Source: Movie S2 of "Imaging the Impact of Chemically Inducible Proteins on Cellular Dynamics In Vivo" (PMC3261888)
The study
The authors fuse proteins to a destabilization domain (DD), a tag that sends the protein to the proteasome unless the small molecule Shield-1 binds and protects it. They use it to adjust the level of E-cadherin, a cell-cell adhesion protein, in human breast cancer cells (231LN, an MDA-MB-231 derivative with negligible E-cadherin of its own), in culture and in chick embryos, and film the cells.

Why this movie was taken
It is the culture test of the tunable E-cadherin. Cells stably express E-cadherin fused to zsGreen and DD (green, shows where the fusion protein is and how much) and tdTomato (red, fills the cytoplasm and shows cell shape). Top row: vehicle control. Bottom row: 0.2 µM Shield-1. Left: green only; right: green and red merged. Time-lapse fluorescence microscopy; the caption gives one image every 15 min. Printed clocks run from 0 to 18:00 h (top) and 18:15 h (bottom). Scale bars 50 µm. The two rows are different fields, and brightness may not be comparable between them.

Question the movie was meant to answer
Do the amount and location of the E-cadherin fusion, the contacts between cells and cell shape change over time, with and without Shield-1?

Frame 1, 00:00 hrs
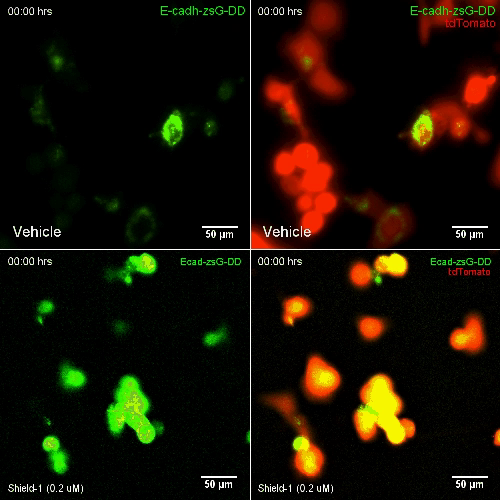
These breast cancer cells make almost no E-cadherin of their own, so the fusion protein is their main chance of building cadherin junctions. Normally, E-cadherin passes through the ER and Golgi to the plasma membrane, binds E-cadherin on a neighbour, and links through catenins to actin; in other work, E-cadherin put into MDA-MB-231 cells recruited β-catenin and p120 to contacts and increased aggregation (PMC2656544). Here the DD tag sets its lifetime: unprotected fusion goes to the proteasome, whereas Shield-1-bound fusion should survive and accumulate. The experiment asks whether that extra protein reaches contacts and changes how cells hold together.

Without Shield-1, most cells hold little fusion, although tdTomato shows many cells are present, including a clump of rounded ones that is nearly fusion-free. Degradation is leaky or uneven, though: one cell is bright and granular, and another has a faint ring around a dark centre, probably ER and Golgi around the nucleus.

With Shield-1, nearly every cell gives some signal in the fusion channel, and the brightest sit in a compact cluster. In the dimmer cells this signal is even and rises with tdTomato, so cell thickness or tdTomato spill-over may contribute; how many truly carry fusion is unclear. The bright cluster suggests stabilization began before filming, but the rows' brightness may not be comparable. No sharp line of E-cadherin marks the cell borders, though near-saturated signal could hide one. Cells also clump without Shield-1, so clustering alone does not yet demonstrate E-cadherin adhesion; most Shield-1 cells are rounded and poorly spread.

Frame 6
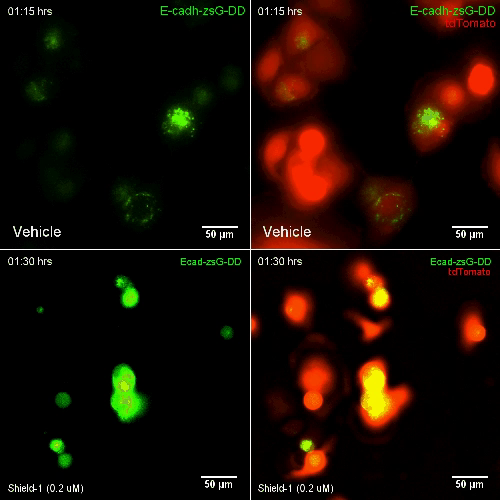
Cells in both fields are settling and spreading, but neither shows a border line of E-cadherin. Without Shield-1, the rounded clump loosens into broader, overlapping cells with blurred individual outlines, which is probably attachment to the substrate through integrins and actin rather than E-cadherin, since these cells hold almost no fusion. In the brightest vehicle cell, the fusion gathers into a compact mass with scattered puncta, and the ringed neighbour now shows dots around its nucleus. These are probably Golgi, endosomes or lysosomes, so fusion that escapes degradation stays largely internal.

With Shield-1, the fusion-rich cluster contracts from a ragged group into a compact, two-lobed body. Adhesion could drive this compaction, but cortical contractility could too. A tdTomato-filled, fusion-poor cell that sits at the cluster's lower edge from the start then pushes out a broad protrusion at 01:30. Several other cells grow pointed extensions.

The Shield-1 fusion signal and background noise drop together within the first 15 minutes, suggesting a display change rather than protein loss; dim cells simply fall below the display cutoff.

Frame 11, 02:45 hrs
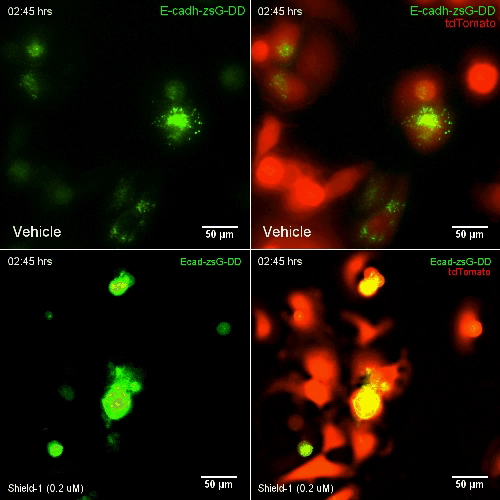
The Shield-1 cells are now spreading and pulling apart rather than sealing together. The tdTomato-filled, fusion-poor cell at the cluster's lower edge slides out from beneath it by 02:00, becomes a crescent by 02:15 and then spreads on its own. Its low fusion level may explain the weak hold, but one departure cannot prove it. The cluster's upper part flattens, sends out a ragged, probably actin-driven protrusion and shows granular fusion, while its lower part stays round and bright. Several neighbours lose fusion signal as they flatten, which could be thinning of the cell rather than degradation.

Without Shield-1, the clump opens into elongated, still-touching cells. The perinuclear ring breaks into two patches as its cell lengthens, and puncta scatter outward from the brightest cell's central mass, consistent with vesicle transport. A late brightening also lifts the background, so it does not show accumulation. Neither condition shows a distinct E-cadherin border.

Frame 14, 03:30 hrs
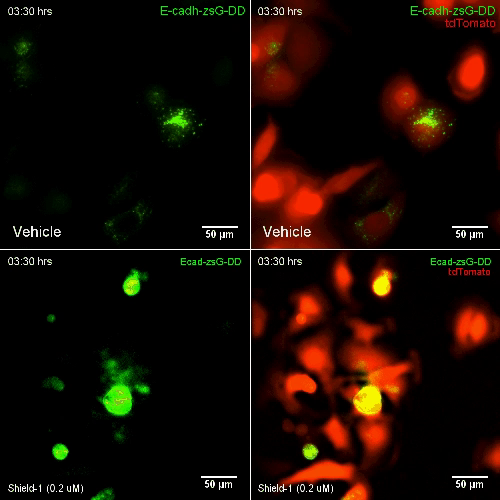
Substrate spreading still outpaces any sealing between cells. With Shield-1, a rounded cell perched on its neighbour's edge settles beside it into a paired, elongated shape, and its modest fusion signal nearly vanishes between 03:00 and 03:15 while tdTomato stays strong. Flattening, which thins the light path and drops dim signal below the display cutoff, explains this better than degradation in 15 minutes with Shield-1 present. Two touching cells beside the cluster part, the lower one curling into a bean shape. The cluster's upper part extends a pointed arm as its fusion splits into patches, but its bright lower part stays round. The brightest cells may be round because they adhere poorly to the substrate, so brightness partly reflects thickness.

Without Shield-1, an isolated round cell also flattens, so spreading does not require Shield-1. The brightest cell's fusion mass loosens into a ribbon with puncta, a Golgi-like arrangement; its dimming accompanies a falling background. Neither condition shows a distinct E-cadherin border.

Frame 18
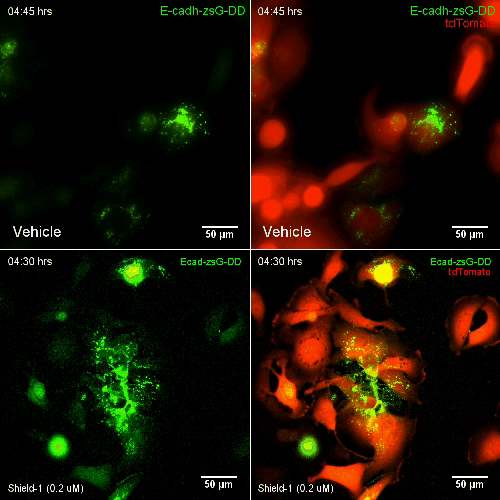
The fusion-rich Shield-1 cluster is flattening, and its fusion proves to be largely vesicular. Its round lower body turns mottled by 03:45, then opens into puncta and branching strands that reach over tdTomato-poor areas, suggesting a thin, spread cell there with little tdTomato. A bright strand now runs between tdTomato-filled neighbours. It is the first candidate for E-cadherin at a contact, but a Golgi ribbon or membrane folds could look the same. Sharper focus near the substrate also helps reveal this detail, since flat cells sharpen while an isolated round cell blurs.

Dim signal reappears in flat neighbours at 04:15 as the whole display brightens, so its earlier loss was largely a cutoff effect in thinning cells rather than degradation. This even signal follows tdTomato, however, and may be partly spill-over. Many cells now show broad, thin margins, probably actin-driven lamellae. The touching pair opens a lens-shaped gap yet stays joined at its ends, so contact there is incomplete.

Without Shield-1, the brightest cell keeps its perinuclear mass and puncta, while its neighbour extends a curved tail and one elongated cell rounds up.

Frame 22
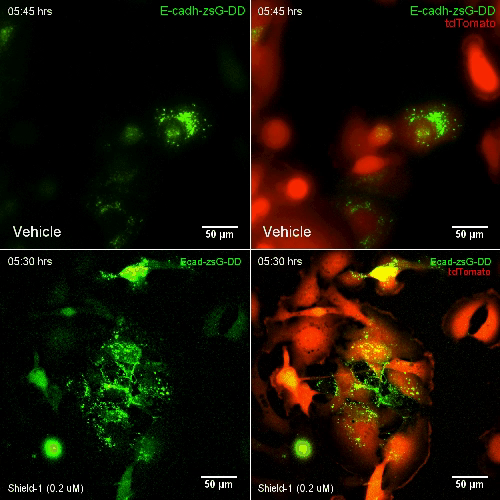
The Shield-1 cluster is reorganizing its fusion from one thick strand into a thinner, branched network, while puncta gather around the centres of spreading cells. Stretches of this network follow the edges of tdTomato-filled cells, and it persists for an hour while changing shape. This strengthens the case for E-cadherin at contacts, but it is not proof: the lines also border and cross tdTomato-poor areas, so they could be folds or processes of a thin, fusion-rich cell.

The group now spreads outward yet stays together, with its upper and side cells extending broad, probably actin-driven lamellae. Cohesion is partial: a lower cell separates from its neighbour, and a process reaching a star-shaped, fusion-bearing cell is drawn into a thin tether, while a separate fusion-poor cell presses against that cell's lower side. The bright cell apart from the cluster elongates, carrying puncta into opposite arms, as expected of vesicle transport.

Without Shield-1, the brightest cell's mass breaks into puncta around a round, dimmer area, perhaps its nucleus or an overlapping cell. A spindle-shaped neighbour shortens, and no comparable network forms.

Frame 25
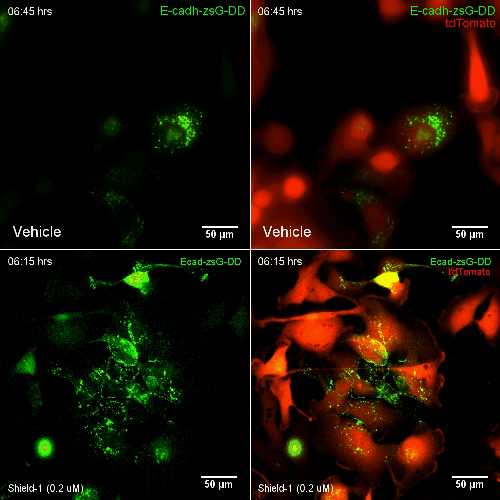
The Shield-1 cluster spreads further, and its fusion network resolves into beaded lines, several tracing cell edges. By 06:00 these lines frame a wedge-shaped tdTomato-filled cell, border the cell beside it and run along the upper margin of the lowest cell. This is the clearest hint yet of E-cadherin collecting at contacts, perhaps as separate clusters in immature junctions. However, the beads could be vesicles near the membrane, and the tangle over the tdTomato-poor area persists.

Cohesion stays selective. A fusion-rich cell in the cluster's upper part condenses into a sharp oval while remaining in the group, whereas a spindle cell withdraws from the lower edge. The star-shaped, fusion-bearing cell and the fusion-poor neighbour pressed against it pull apart. Its tether appears to cross the cluster to a cell on the far side, perhaps a stretched process.

Without Shield-1, the brightest cell's puncta form an arc around a round, probably nuclear area and dim; another cell draws out a long tail. No edge lines appear.

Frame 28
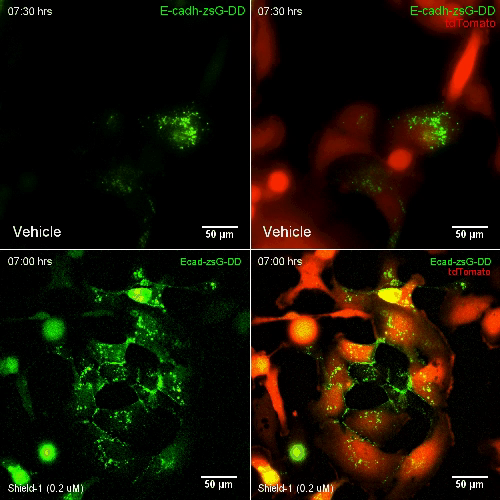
The Shield-1 cluster is opening from the inside as its cells spread outward, yet it holds together as a ring. Gaps appear at its centre by 06:45 and enlarge by 07:00, while the small wedge-shaped cell disappears from view. Fusion-rich strands and corners still connect neighbours across this strained region, and a beaded line follows the interface above the lowest cell. This suggests E-cadherin contacts bearing tension, probably through actin. However, fusion also outlines the gaps, where it may mark free membrane or processes of the thin, tdTomato-poor cell, so an edge line alone is not a junction.

The tether across the cluster is only a stub by 06:45 and then gone, so that link failed. The oval cell within the cluster flattens into a broad wedge joined to the large central cell at one bright corner, while the separate bright cell above stays oval and moves onto the group's upper edge. A flat outer cell contracts at 06:30 and is round by 06:45, perhaps for division or through detachment; its fusion-channel signal brightens partly because it thickens, and the later background rise adds to this.

Without Shield-1, the brightest cell's fusion remains in shifting puncta, and a tapered cell becomes a spindle without forming edge lines.

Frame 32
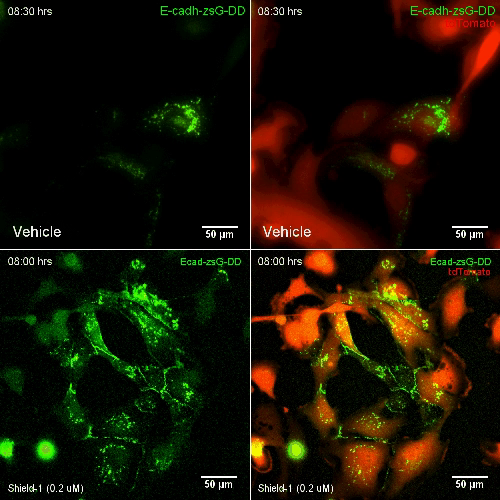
E-cadherin contacts with Shield-1 are both failing and forming. The bright corner joining two cells across the upper gap breaks by 07:15. The released left cell, which had been the oval cell of the cluster, narrows into a spindle, then touches an upper neighbour by 08:00, so the ring reopens and reseals. The tdTomato-poor cells below stretch into a fusion-edged bridge, as expected under tension.

The line above the lowest cell straightens and persists, and another appears between the two lowest cells. Lines shared by tdTomato-filled cells, plus polygonal outlines among the tdTomato-poor cells, are the strongest evidence yet for E-cadherin junctions, although catenin and actin linkage is unseen. The bright upper cell that had stayed apart flattens from 07:30 against the group, and a line forms beneath it, between its orange-toned partner's successor at the group's edge and the large central cell.

The rounded outer cell becomes three-lobed at 07:15 and respreads by 08:00, favouring division over detachment, probably with three poles.

Without Shield-1, fusion remains in shifting puncta around the probable nucleus, with no edge lines.

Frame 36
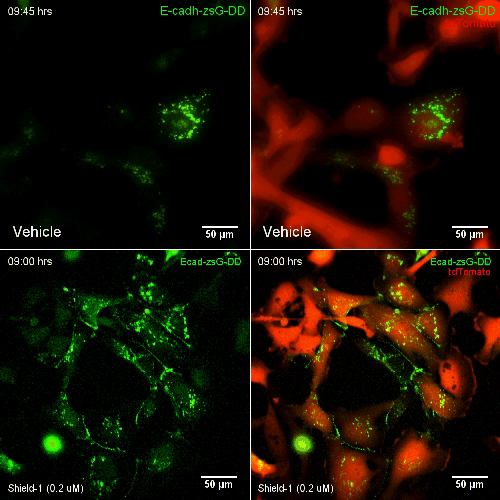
With Shield-1, E-cadherin is passing from ragged accumulations into longer, beaded lines as the group rearranges. The mass below the upper oval cell resolves by 08:30 into edges framing a triangular cell, while the straight line between its elongated neighbours persists. The line above the lowest cell lasts the hour and curves up the next cell's side by 08:45, as expected if an adhesive contact lengthens. Part of the triangular outline faces free space, however, so E-cadherin also marks unpaired membrane. The falling background sharpens these lines somewhat.

Junctions remain mobile. The released spindle shortens into a polygon, and a line beneath it stretches toward the bridge by 08:45. That line shortens by 09:00 as the tdTomato-poor bridge moves against the elongated cells, narrowing the upper gap and enlarging the lower one. Unequal actomyosin pulling probably drives this shift.

The outer cell that rounded up has become three separate, touching bodies by 08:30, so it did divide, into three. These fusion-poor daughters show no E-cadherin line between them.

Without Shield-1, the tailed cell withdraws from the brightest cell, having formed no visible edge line; fusion stays in puncta, including dim ones in neighbours.

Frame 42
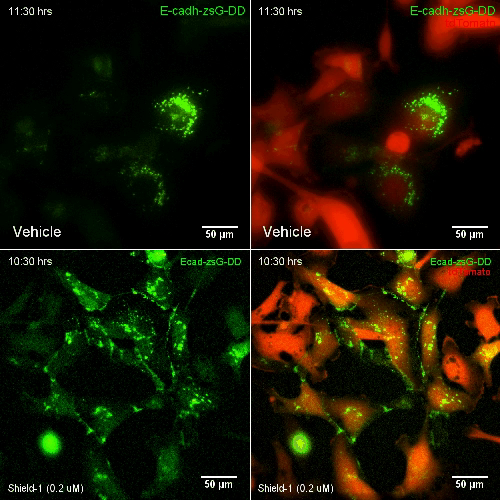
The Shield-1 cells are strengthening some E-cadherin contacts while losing others. The triangular cell narrows into an upright bar by 09:45, and a beaded line persists along the side facing its large central neighbour through 10:30. At its upper end this line meets another beneath the oval cell, forming a vertex like those in epithelial sheets, so these are probably adherens-type contacts. They remain beaded and reach free edges, suggesting immature junctions.

Below, contacts yield. The line above the lowest cell shrinks to bright points as the cell above contracts, and a wide gap opens between the lowest cells. Actomyosin tension could peel the contact back, leaving E-cadherin at its last attachments. A diagonal line along the central cell's lower edge, where it borders the tdTomato-poor bridge, shortens by 09:45 but remains visible at 10:15. Late brightening accompanies higher background, so accumulation is not shown. Two of the three fusion-poor daughters lose the cleft between them by 10:00, from overlap or incomplete cytokinesis.

Without Shield-1, fusion gathers into a perinuclear crescent in the brightest cell, and a shortening neighbour forms a similar arc, consistent with Golgi or endosomal retention. No edge lines form.

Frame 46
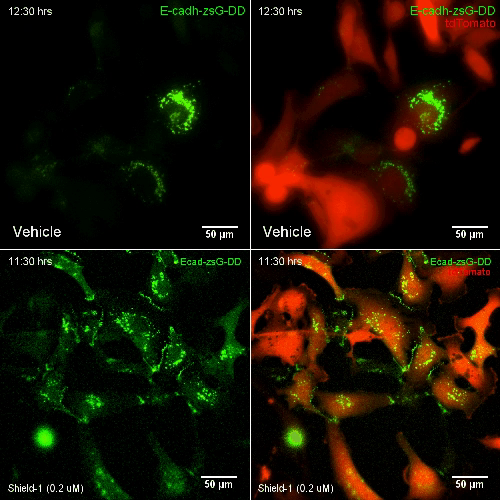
The Shield-1 cells keep their E-cadherin contacts while changing shape around them, so these junctions are adhesive but easily remodelled. The upright bar cell pulls its upper end down by 11:00 and becomes a compact polygon by 11:30. Its beaded line shortens with it yet stays against the large central cell, suggesting that the contact shrinks with the contracting cell instead of peeling apart. The vertex I compared with an epithelial sheet opens, so it was transient. The line beneath the oval cell survives that break.

The upper elongated cell narrows from a broad end to a fine tip whose E-cadherin cap stays at the central cell's corner, as expected if actomyosin tension loads a small remaining attachment. Nearby, the tdTomato-poor bridge thins into fusion-bearing strands around widening gaps, and a lower cell withdraws its tip from the group.

Without Shield-1, a fusion-poor cell spreads into a broad fan toward the arc-bearing cell. No E-cadherin line appears where they approach, and that fusion stays perinuclear.

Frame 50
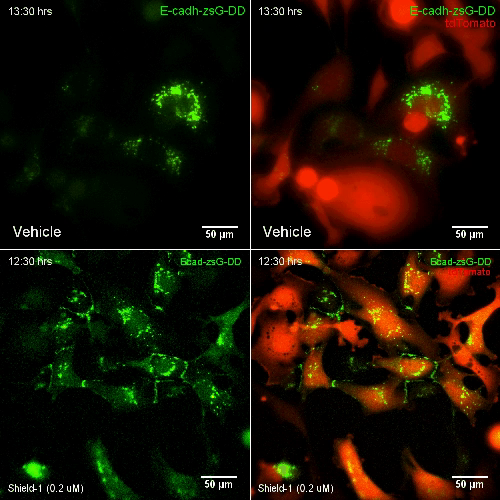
The Shield-1 cells are reorienting E-cadherin contacts rather than simply keeping or losing them. The compact polygonal cell lengthens sideways, and the beaded line facing its central neighbour swings from upright toward horizontal by 12:00. By 12:30, lines frame its upper and right sides, and an L-shaped one borders a tdTomato-poor area below, suggesting junctions to several neighbours. A short bright bar also marks the contact between the two lower-left cells.

The tdTomato-poor tangle at the upper left resolves into a rounded, fusion-edged outline around puncta, supporting a thin cell there.

Other attachments fail, probably under actomyosin pulling. The line beneath the oval cell shrinks to a short remnant, the bridge breaks as a fusion-poor cell withdraws its process, and the lower spindle detaches after 12:15. The central cell extends after the retreating upper cell while its E-cadherin cap fades.

Without Shield-1, the arc divides into two clusters flanking the probable nucleus. Fusion remains punctate, without edge lines, even as cells touch.

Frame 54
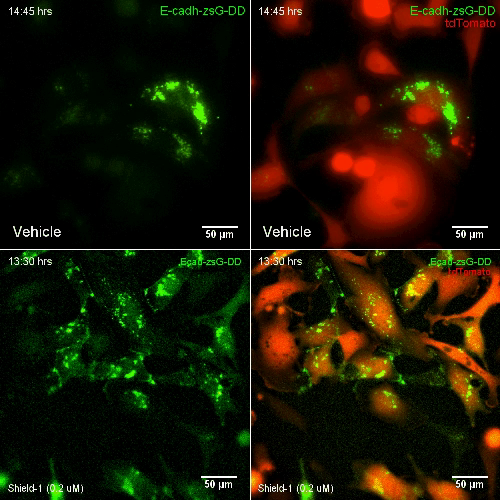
With Shield-1, E-cadherin contacts keep turning over as cells crawl through the group. The lower cell that shared the short bright bar with its left neighbour shifts beneath the polygonal cell by 12:45, then moves away alone by 13:30, so that contact failed within an hour. The polygonal cell shortens, and its upper and right-hand lines break into corner patches while focus is still sharp, probably as actomyosin contraction shrinks or frees its contacts. The thin, fusion-edged cell narrows into a beaded strand.

The line beneath the oval cell regrows from its remnant into a long curve by 13:00, then shortens again. Much of it faces a gap, so it is partly unpaired membrane. The fusion-poor cell that withdrew its process smooths its ragged front and reaches down again toward the polygonal cell by 13:00. Puncta in the central cell disperse along its length, consistent with vesicle transport.

Without Shield-1, the brightest cell's fusion opens into a broad perinuclear arc and a large fusion-poor cell rounds up. No edge lines form.

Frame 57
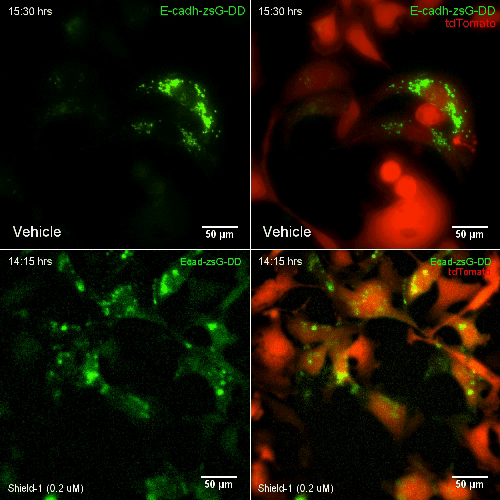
The Shield-1 group is losing its cross-links as cells contract toward opposite sides, so E-cadherin contacts still yield to pulling. The polygonal cell draws back from the tdTomato-poor bridge, which thins to a beaded thread by 14:00 and is broken by 14:15, opening one large central gap. The cell turns upright, and its fusion gathers into a bright patch at its lower end. That patch lies toward the lower cell I described as having moved away alone; this cell now stretches back and nearly touches it, perhaps re-forming a contact.

The large central cell gathers its body upward, leaving a thin process that still reaches its right-hand neighbour, probably held by residual adhesion while actomyosin contracts. Sharp lines and puncta soften partly because focus worsens, so their fading does not show protein loss.

Without Shield-1, the large rounded cell moves away from the fusion-bearing cells, leaving no visible E-cadherin line. A small neighbour elongates, and the brightest cell's perinuclear arc persists.

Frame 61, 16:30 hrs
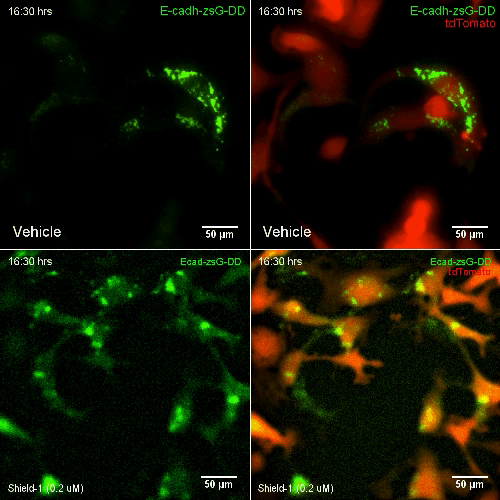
With Shield-1, the group is pulling out into a net of cells joined by narrow connections with fusion-rich patches. The large central cell loses its process to the right-hand neighbour by 14:45, while the line beneath the oval cell lengthens toward it, then collapses to a short patch by 15:30. Retraction and shrinkage fit actomyosin pulling on weak contacts. The lower cell moves off again by 14:45, so the contact I thought might re-form did not.

The polygonal cell instead turns sideways between two neighbours, with its bright patch on their shared underside. By 16:30 it has become compact, with one fusion spot where an upper-left cell's process meets it and another toward the star-shaped, fusion-poor cell. These spots could be load-bearing adhesions or vesicle clusters: focus is now poor enough to blur groups of puncta into patches, so neither reading is favoured. The Shield-1 clock jumps an hour before 16:30, hiding the intermediate steps.

Without Shield-1, fusion stays in perinuclear puncta, and a small fusion-poor cell rounds up and moves away, leaving no E-cadherin line.

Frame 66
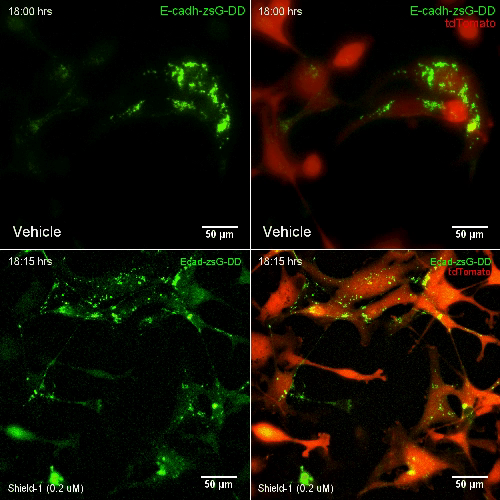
With Shield-1, the cells end as a loosely connected group whose E-cadherin fusion is mostly punctate, not a sealed epithelial sheet. Between 17:00 and 17:45, a step the clock skips over, the compact polygonal cell flattens and elongates alongside its neighbours, many dotted with puncta. The star-shaped cell has separated from it and become a spindle. Sharper focus resolves the blurred patches largely into clustered puncta, so vesicles explain most of them better than adhesions. At 18:00 a fine line runs between the side-by-side elongated cells, and a short fusion bar between the upper-right neighbours persists; both remain credible junctions. The beaded thread to the lower-left cell dims by 18:15 but can still be traced, as a thinning membrane tether would. A tdTomato-poor, fusion-bearing process ends in a broad foot, and the formerly rounded lower-right cell spreads onto its neighbours.

Without Shield-1, the brightest cell's puncta open into a ring around its probable nucleus, while fusion-poor cells move freely. Shield-1 cells thus show more edge-associated fusion and partial, unstable cohesion, but uncertain brightness scaling prevents comparing amounts.

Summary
E-cadherin must reach the plasma membrane and bind E-cadherin on a neighbour to hold cells together. The DD tag normally sends the fusion to the proteasome, and Shield-1 should spare it (PMC4493054). With Shield-1, rounded cells flattened over the first 4.5 h, and the thick signal of the central cluster resolved into puncta and strands. By 06:15, beaded lines traced some cell edges. By 08:00, fusion lined a ring of cells, including an interface between tdTomato-filled cells and polygonal outlines among tdTomato-poor ones. Meanwhile a fusion-poor outer cell rounded up and divided into three bodies (06:45–08:30) with no line between them. From 09:00 to 12:30, lines lengthened, shrank and reoriented as cells changed shape, probably under actomyosin tension. Contacts then failed: one bridge broke by 12:30 and another by 14:15. By 18:15, loosely connected, elongated cells carried mostly punctate fusion, with a few lines, short bars and thin tethers. Without Shield-1, cells also spread and moved, but fusion was conspicuous in few of them and stayed in puncta, mostly perinuclear, without distinct border lines.

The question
The movie answers partly. Location changes clearly with Shield-1: fusion goes from near-saturated signal (00:00) to puncta and strands (04:30), edge lines (07:00–13:15) and mainly puncta (18:15). The vehicle frames at 08:30, 13:30 and 18:00 show internal-looking puncta instead. Contacts change too, but cohesion is temporary and selective, and no sealed sheet forms. Dose may matter: the paper's companion in vivo movies show thick, lasting fusion bands between cells at 1.0 µM, while their caption reports no E-cadherin junctions at 0.2 µM, the dose used here. Cell shape changes in both rows, so spreading cannot be credited to E-cadherin. Amount is not resolved: display scaling jumps at 00:15 and 04:15, thickness and focus vary, and dim, even signal follows tdTomato. With one field per condition, and different fields, the effect of Shield-1 on adhesion remains suggestive.

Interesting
First, the Shield-1 edge lines are transient. The detected line length is roughly 300 µm at 07:00 and 420 µm at 11:00, but only about 25 µm at 13:30, before focus worsens. Some lines are visible again at 18:00 (about 240 µm), so the later loss is partly focus. E-cadherin may be endocytosed as contacts fail. zsGreen is a tetramer (PMC9384993) and could promote clustering, but in the companion movie zsGreen-DD alone fills Shield-1-treated cells evenly, so the tag by itself does not explain the puncta. I am moderately sure of the shift, unsure of the cause. Surface labelling, endosome and lysosome markers, endocytosis inhibition and a monomeric tag would separate these.

Second, the vehicle's brightest cell keeps abundant puncta without border lines. Fusion escaping degradation may be held in Golgi or lysosomes, or may lack an E-cadherin-bearing partner. Vehicle cells with zsGreen-DD alone also show dim puncta, so incomplete degradation of the tag could produce them without E-cadherin trafficking. The pattern rests mainly on one cell. Organelle markers, and co-culture with E-cadherin-positive cells, would test this.

Third, several sharp outlines at 08:00 surround tdTomato-poor cells. Those cells may express more fusion or adhere better, or low tdTomato may simply make the lines easier to see. I am fairly unsure. Sorting cells by both reporters, then staining β-catenin and measuring contact lifetimes, would help decide.

